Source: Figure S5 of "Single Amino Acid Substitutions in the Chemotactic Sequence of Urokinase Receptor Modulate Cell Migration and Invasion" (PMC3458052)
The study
The authors change one amino acid, Ser90, in the urokinase receptor (uPAR), a cell-surface protein, and test how cells carrying the altered receptors adhere, migrate and invade. One cell line used is HT1080, a human fibrosarcoma line that already makes its own uPAR.

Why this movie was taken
It is the empty-vector control for a scratch assay. HT1080 cells stably transfected with pcDNA3 vector alone (mock) were grown to confluence in a 24-well plate, scratched with a pipette tip and kept in medium with 10% FBS at 37°C, 5% CO2. Other movies show parental cells and cells given wild-type or altered uPAR. Single panel, unstained cells, inverted phase-contrast Zeiss microscope, no fluorescent marker. One field including the scratch was imaged every 30 min for a stated 20 h; the file has 39 frames (about 19 h at that interval) and no printed clock. A white rectangle and a black horizontal line labelled 675,68 µm (675.68 µm, the rectangle's width) are drawn on the image.

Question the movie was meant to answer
How do the scratched area and the cells around it change over time in the control cells?

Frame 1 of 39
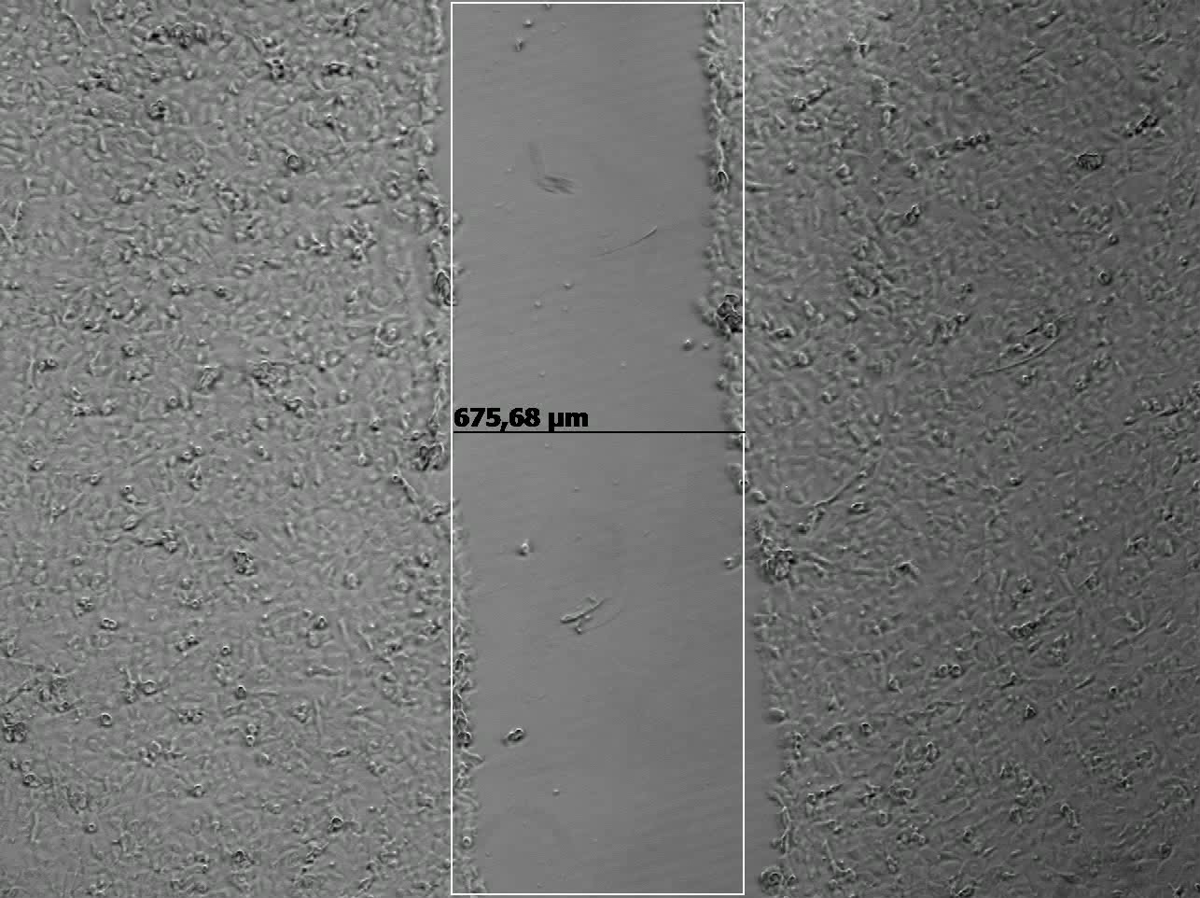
HT1080 fibrosarcoma cells form a crowded sheet on both sides of a strip the pipette tip has just cleared, about 0.54-0.58 mm wide in the upper half and 0.62-0.66 mm in the lower. These mesenchymal tumour cells hold to one another only weakly, so they typically move as individuals: actin pushes out a leading lamella, integrins grip the matrix, and actomyosin pulls the rear forward. Their own uPAR, a GPI-anchored receptor, binds urokinase and vitronectin (which serum supplies) and works with integrins to promote adhesion and Rac-driven protrusion. Because the mock cells carry only empty vector, the movie tests what this endogenous uPAR background does once cells gain free space. With 10% FBS present, division can add to migration, so gap closure alone will not separate the two.

At this moment the response has not visibly begun. The cells remain tightly packed as short spindles and polygons, and the strip holds only a few loose cells or fragments and scrape marks. Along both margins, cells are heaped into ragged, contrasty clumps, probably peeled and rolled back by the tip, and no broad front of spread cells enters the gap. Rounded, refractile cells scattered through the sheet could be dividing, dying or loosely attached; one frame cannot tell.

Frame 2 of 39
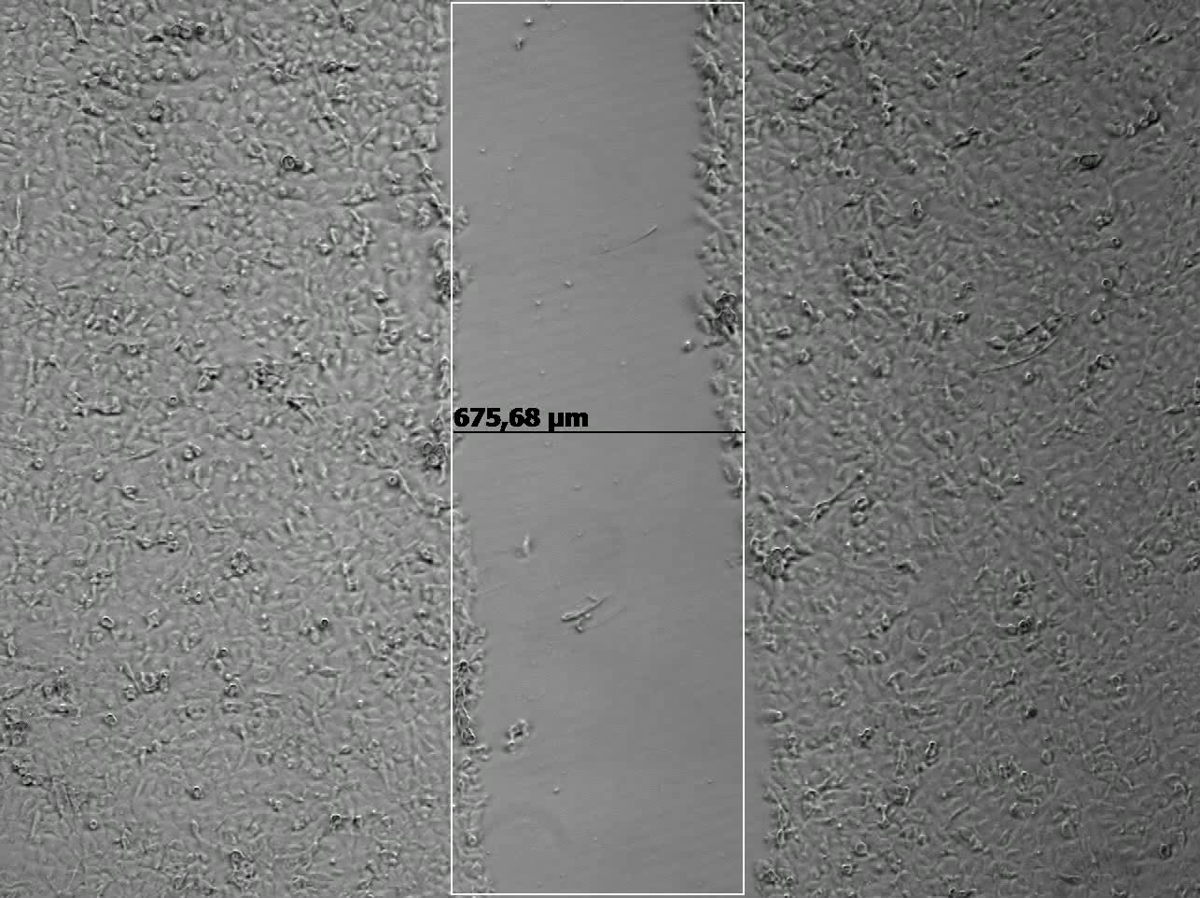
The cells at the wound margins have begun to respond within the first half-hour: they loosen from their heaps and reach into the free space. Along most of both margins, the compact rim becomes a broader, uneven fringe lying about 10-25 µm farther in, up to roughly a cell length, while scrape marks on the plastic stay put, so this is not stage drift. The lower right margin, which the tip cut farther back, moves in by 10-20 µm as well, so its cells respond as promptly as the others. Such an early gain is probably mostly respreading of peeled-back cells, with Rac-driven lamellae finding new integrin contacts, rather than sustained migration. Half an hour is also too short for division to add much.

Within the gap, one rounded loose cell has become narrow and elongated, and a small clump nearby has loosened. At least some of these stranded bodies are therefore probably living cells re-attaching, perhaps helped by serum vitronectin. Nothing here isolates uPAR's contribution.

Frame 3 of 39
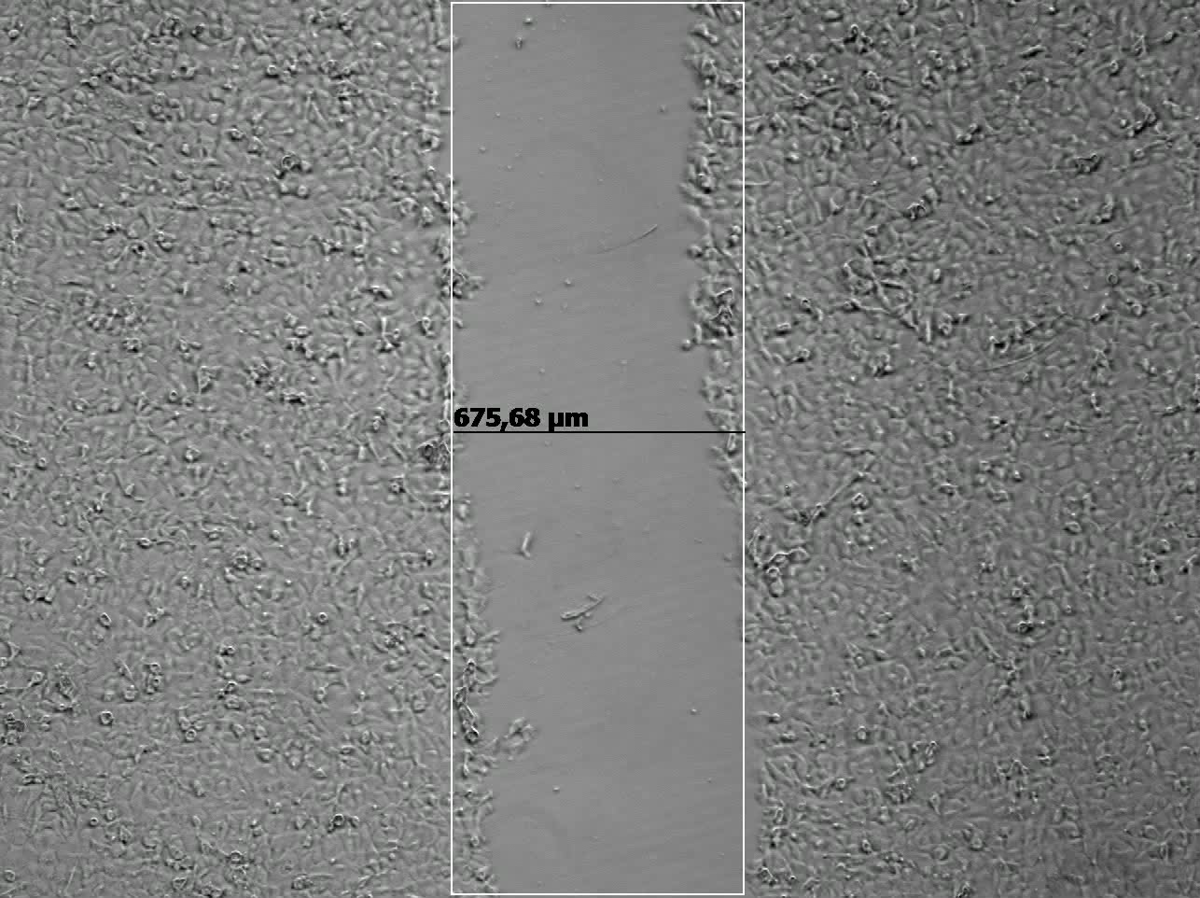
The margin cells keep pushing into the gap about an hour after the first image, and the advance that began as respreading now continues as crawling would. Most of both rims move in by roughly another 10-30 µm, while scrape marks stay fixed. The lower right margin gains a similar 10-20 µm; it lies behind the rest only because it was cut farther back, so its cells show no sign of special damage. The fringe is ragged, with cells projecting separately, as expected of weakly cohesive fibrosarcoma cells, each driving its own actin-based protrusion. Unrolling of heaped cells may still contribute.

In the gap, the small clump near the lower left margin flattens and spreads, strengthening the view that it contains living cells re-establishing integrin adhesions. The forked body nearby hardly changes and may be debris. Behind the right margin, some cells regroup into elongated strands, so motility is not confined to the edge.

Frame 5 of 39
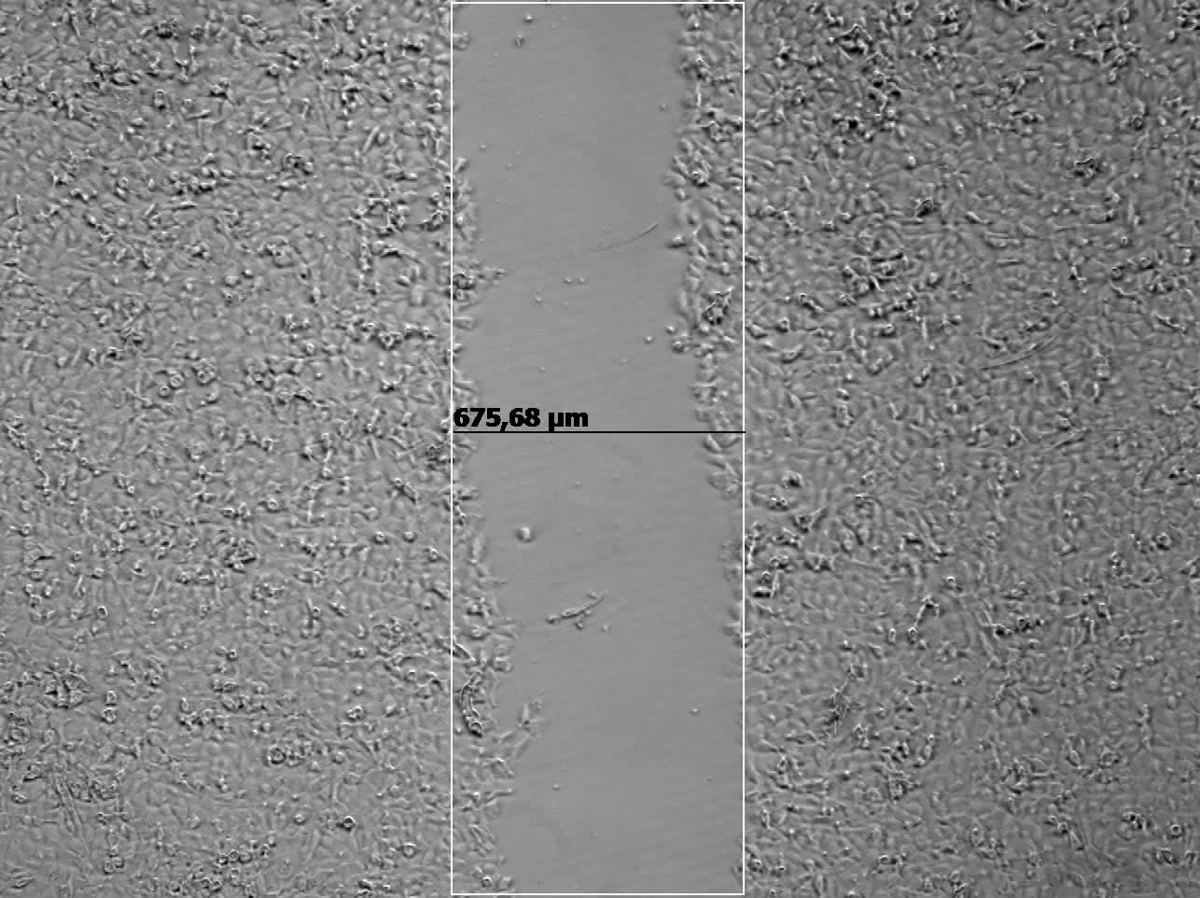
Over this hour the HT1080 cells at both margins keep entering the gap. Most of each rim gains roughly 20-40 µm, while the scrape marks stay fixed. That is about the same hourly pace as in the first hour, so respreading hands over to crawling, in which protrusion, new integrin adhesions and rear retraction must be repeated, without a measurable slow-down. The lower right margin moves in at a similar pace overall and has now come level with where the margin above it began, so its apparent lag is one of starting position.

The small clump near the lower left margin has drawn out into elongated cells, and the advancing fringe has almost reached it. The isolated cell above it, elongated earlier, has rounded up and stays round for at least half an hour. It may be entering mitosis or losing its grip; only daughters or re-spreading would decide. The forked body stays inert, probably debris. Cells deep in the sheet also rearrange, so movement is general, though not necessarily directed at the wound.

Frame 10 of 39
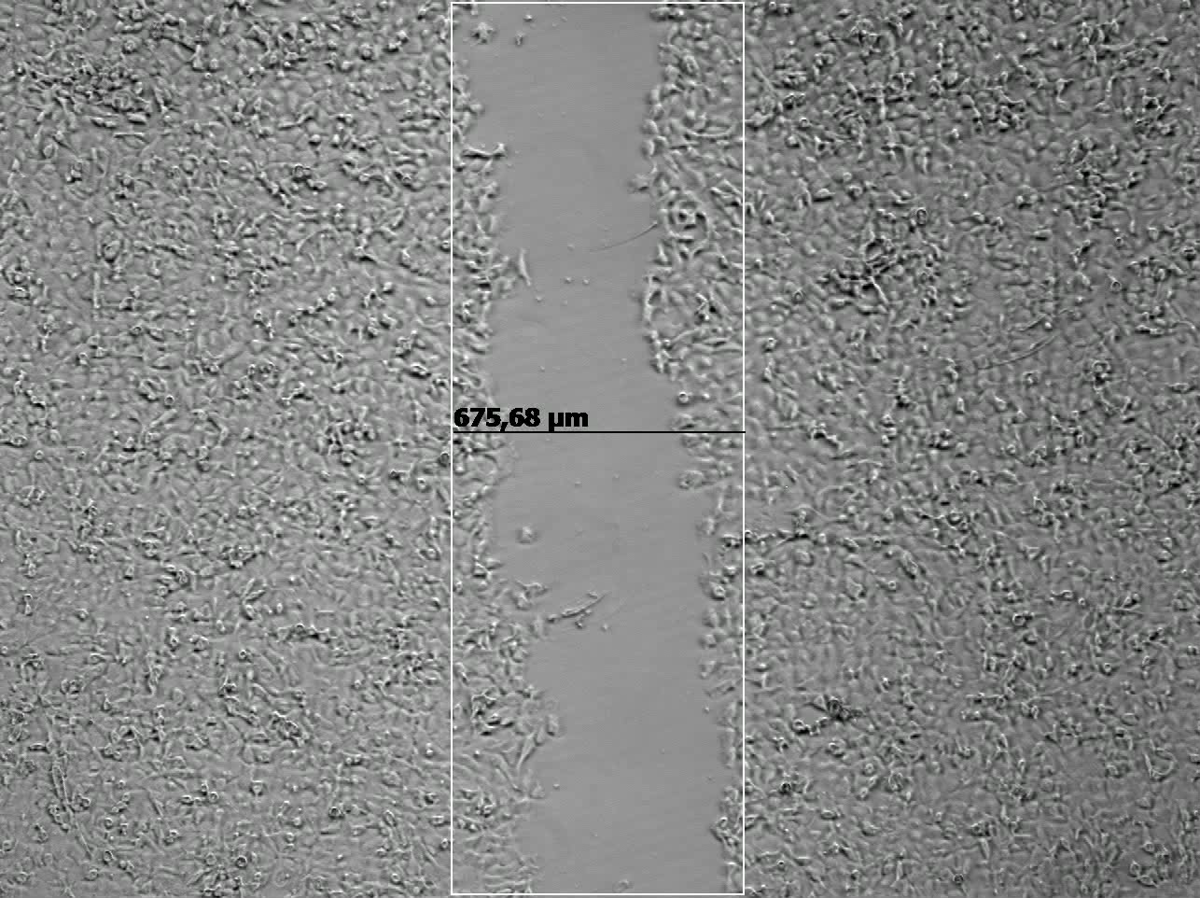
The HT1080 cells have settled into steady crawling: over about 2.5 h most of both rims advance roughly 45-75 µm, or about 25 µm per hour, only slightly less than before. Marginal heaps loosen into separate cells, and the lower right rim keeps up with the others at 50-60 µm. A pace that barely falls once peeled-back cells have had time to unroll suggests that crawling already supplied much of the earlier gain.

The front stays uneven. Some spindle cells project from the left rim. The upper right rim keeps moving in along its whole length, except for short stretches where a spindle cell lies along the edge and progress pauses for an hour or so. Cells probably alternate between protruding and repolarising, with little coordination between neighbours. The left fringe has absorbed the small clump of re-attached cells, so closure includes survivors left in the scratch.

The isolated round cell stays round for about 2 h, then looks flatter and irregular without clear daughters. That is long for mitosis; re-spreading or dying is possible. The sheet behind remains filled, so crowding and perhaps division could sustain the advance.

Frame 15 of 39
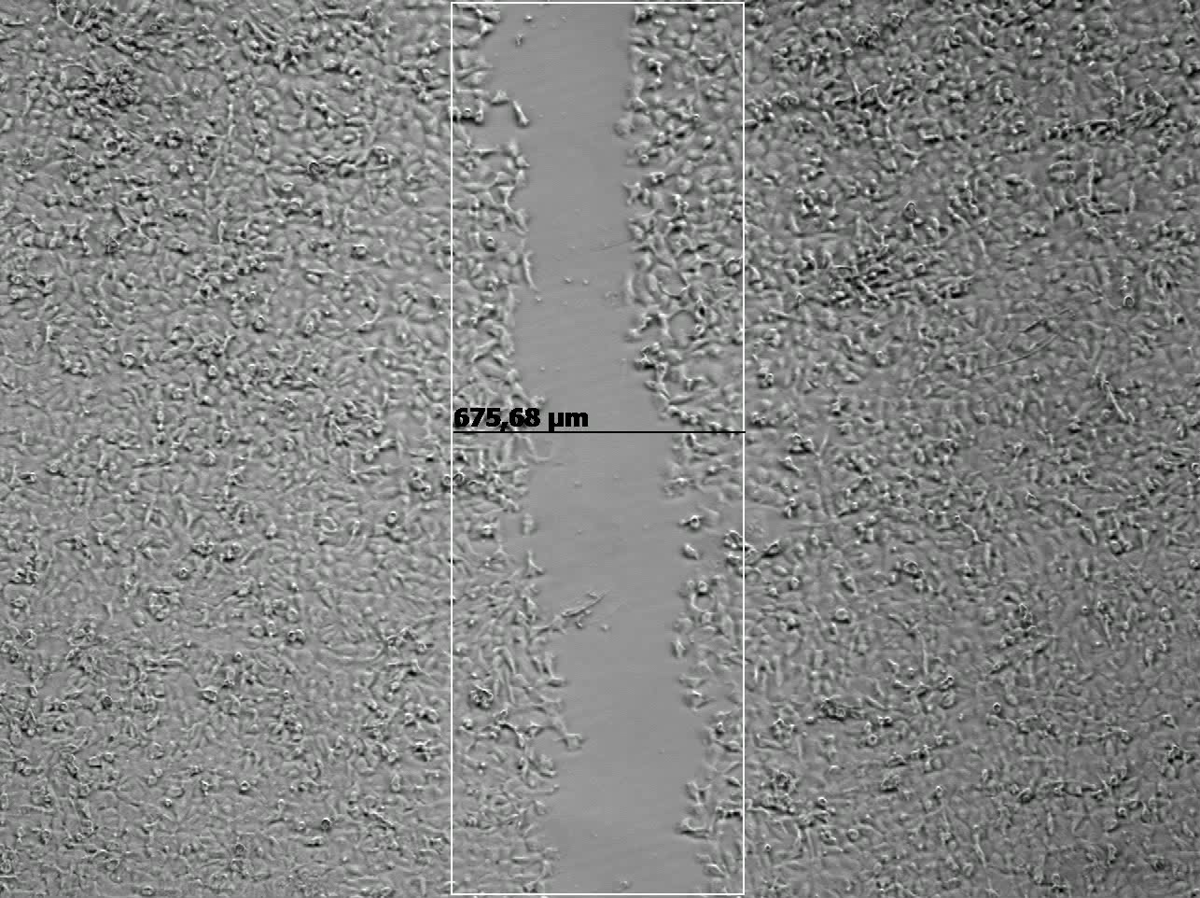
The HT1080 cells keep crawling in from both sides, a little more slowly than before. Most of each rim gains 35-60 µm in 2.5 h, about 20 µm per hour, leaving roughly 210-250 µm open in the upper gap and 230-330 µm lower down. This persistence, well after peeled-back cells should have unrolled, favours sustained protrusion and re-adhesion as the main driver.

The upper right rim advances along its whole length, and the lower right rim gains slightly more, about 55-60 µm. On the left, a spindle cell that led the fringe hardly moves while neighbours catch up, and others poke out singly, so leadership is not fixed. Small clear patches appear between cells in the right fringe, as expected when weakly attached cells disperse individually. One, at the original right margin, has a faint granular centre, so it may be a very flat cell, not bare plastic.

The left fringe reaches the once-isolated round cell, which has stayed compact in the same place, so its fate remains unresolved. The forked body remains fixed, still probably debris. The deeper sheet rearranges but stays filled; division could contribute.

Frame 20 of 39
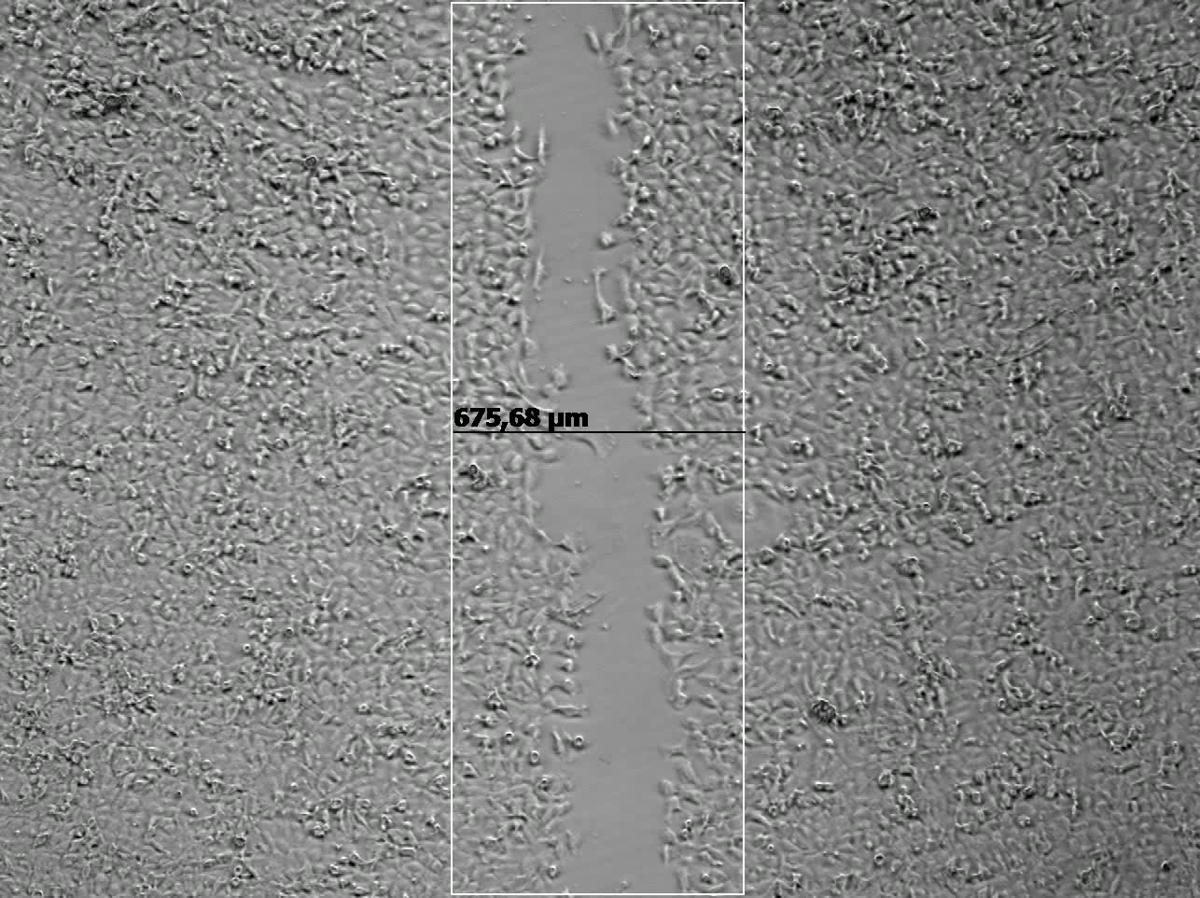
The HT1080 cells go on closing the gap by individual crawling, and the open space now measures about 120-190 µm in the upper half and 140-240 µm in most of the lower half. Gains are uneven. The lower right rim advances roughly 40-70 µm, whereas part of the upper left rim gains little, with spindle cells lying along the edge there. Those cells have probably polarised parallel to the margin, so their actin-based protrusion adds little to closure.

Division now adds cells inside the wound as well. In the right fringe a spread cell rounds up, splits into two bright halves within an hour and flattens again as two cells; across the gap, another has just rounded.

One slender cell stretches ahead of the upper right rim, and a large cell with a broad lamella reaches far into the gap from the left near mid-height. Behind the lower right front, two smooth areas 100-150 µm or more across each surround a granular, nucleus-like centre. They are most likely giant, very flat cells, probably polyploid or multinucleate, and not gaps left by dispersing neighbours. The left fringe reaches the forked body without displacing it, consistent with debris stuck to the plastic.

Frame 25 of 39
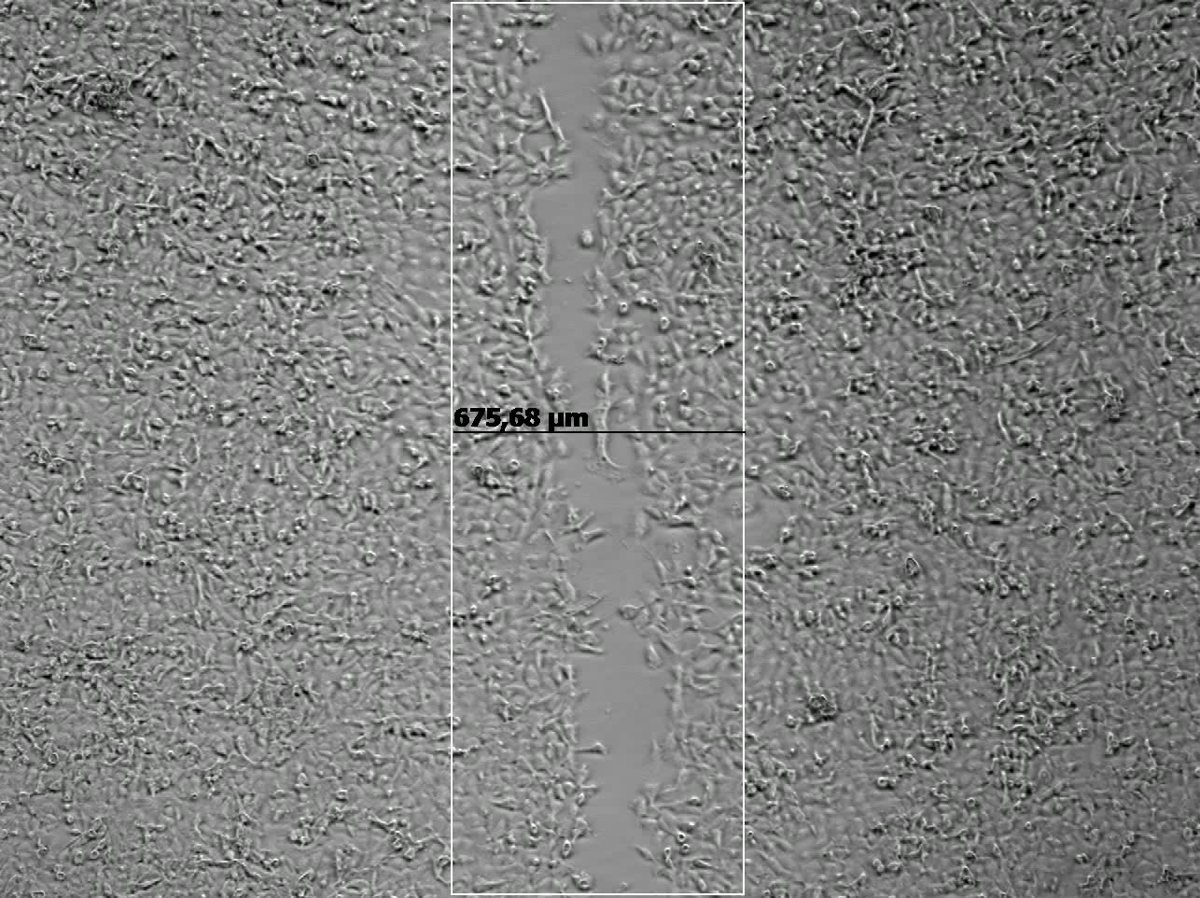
The HT1080 cells have nearly brought the rims together in the upper gap, which is down to about 60-110 µm and not yet bridged. Lower down, some stretches hardly narrow and remain 150-210 µm wide. The upper left rim advances again along its top part, where one spindle cell now points obliquely into the gap, but the stretch below it gains barely 10-15 µm. Polarity parallel to the edge is therefore lost in some cells and kept in others.

Leading cells do not keep their lead. The slender cell ahead of the right rim steps out further, then rejoins the edge as neighbours catch up. The large cell that reached in from the left near mid-height crosses much of the gap behind its broad lamella, then turns to lie along it, so strong protrusion need not aim across the wound.

Division continues in the fringes: the cell that had rounded on the left splits and its daughters spread, and another on the right divides within about 1.5 h. The two giant flat cells persist, and the one nearer the gap carries its granular centre about 60 µm inward, so it crawls with the front. New cells thus join migrating ones in filling the strip.

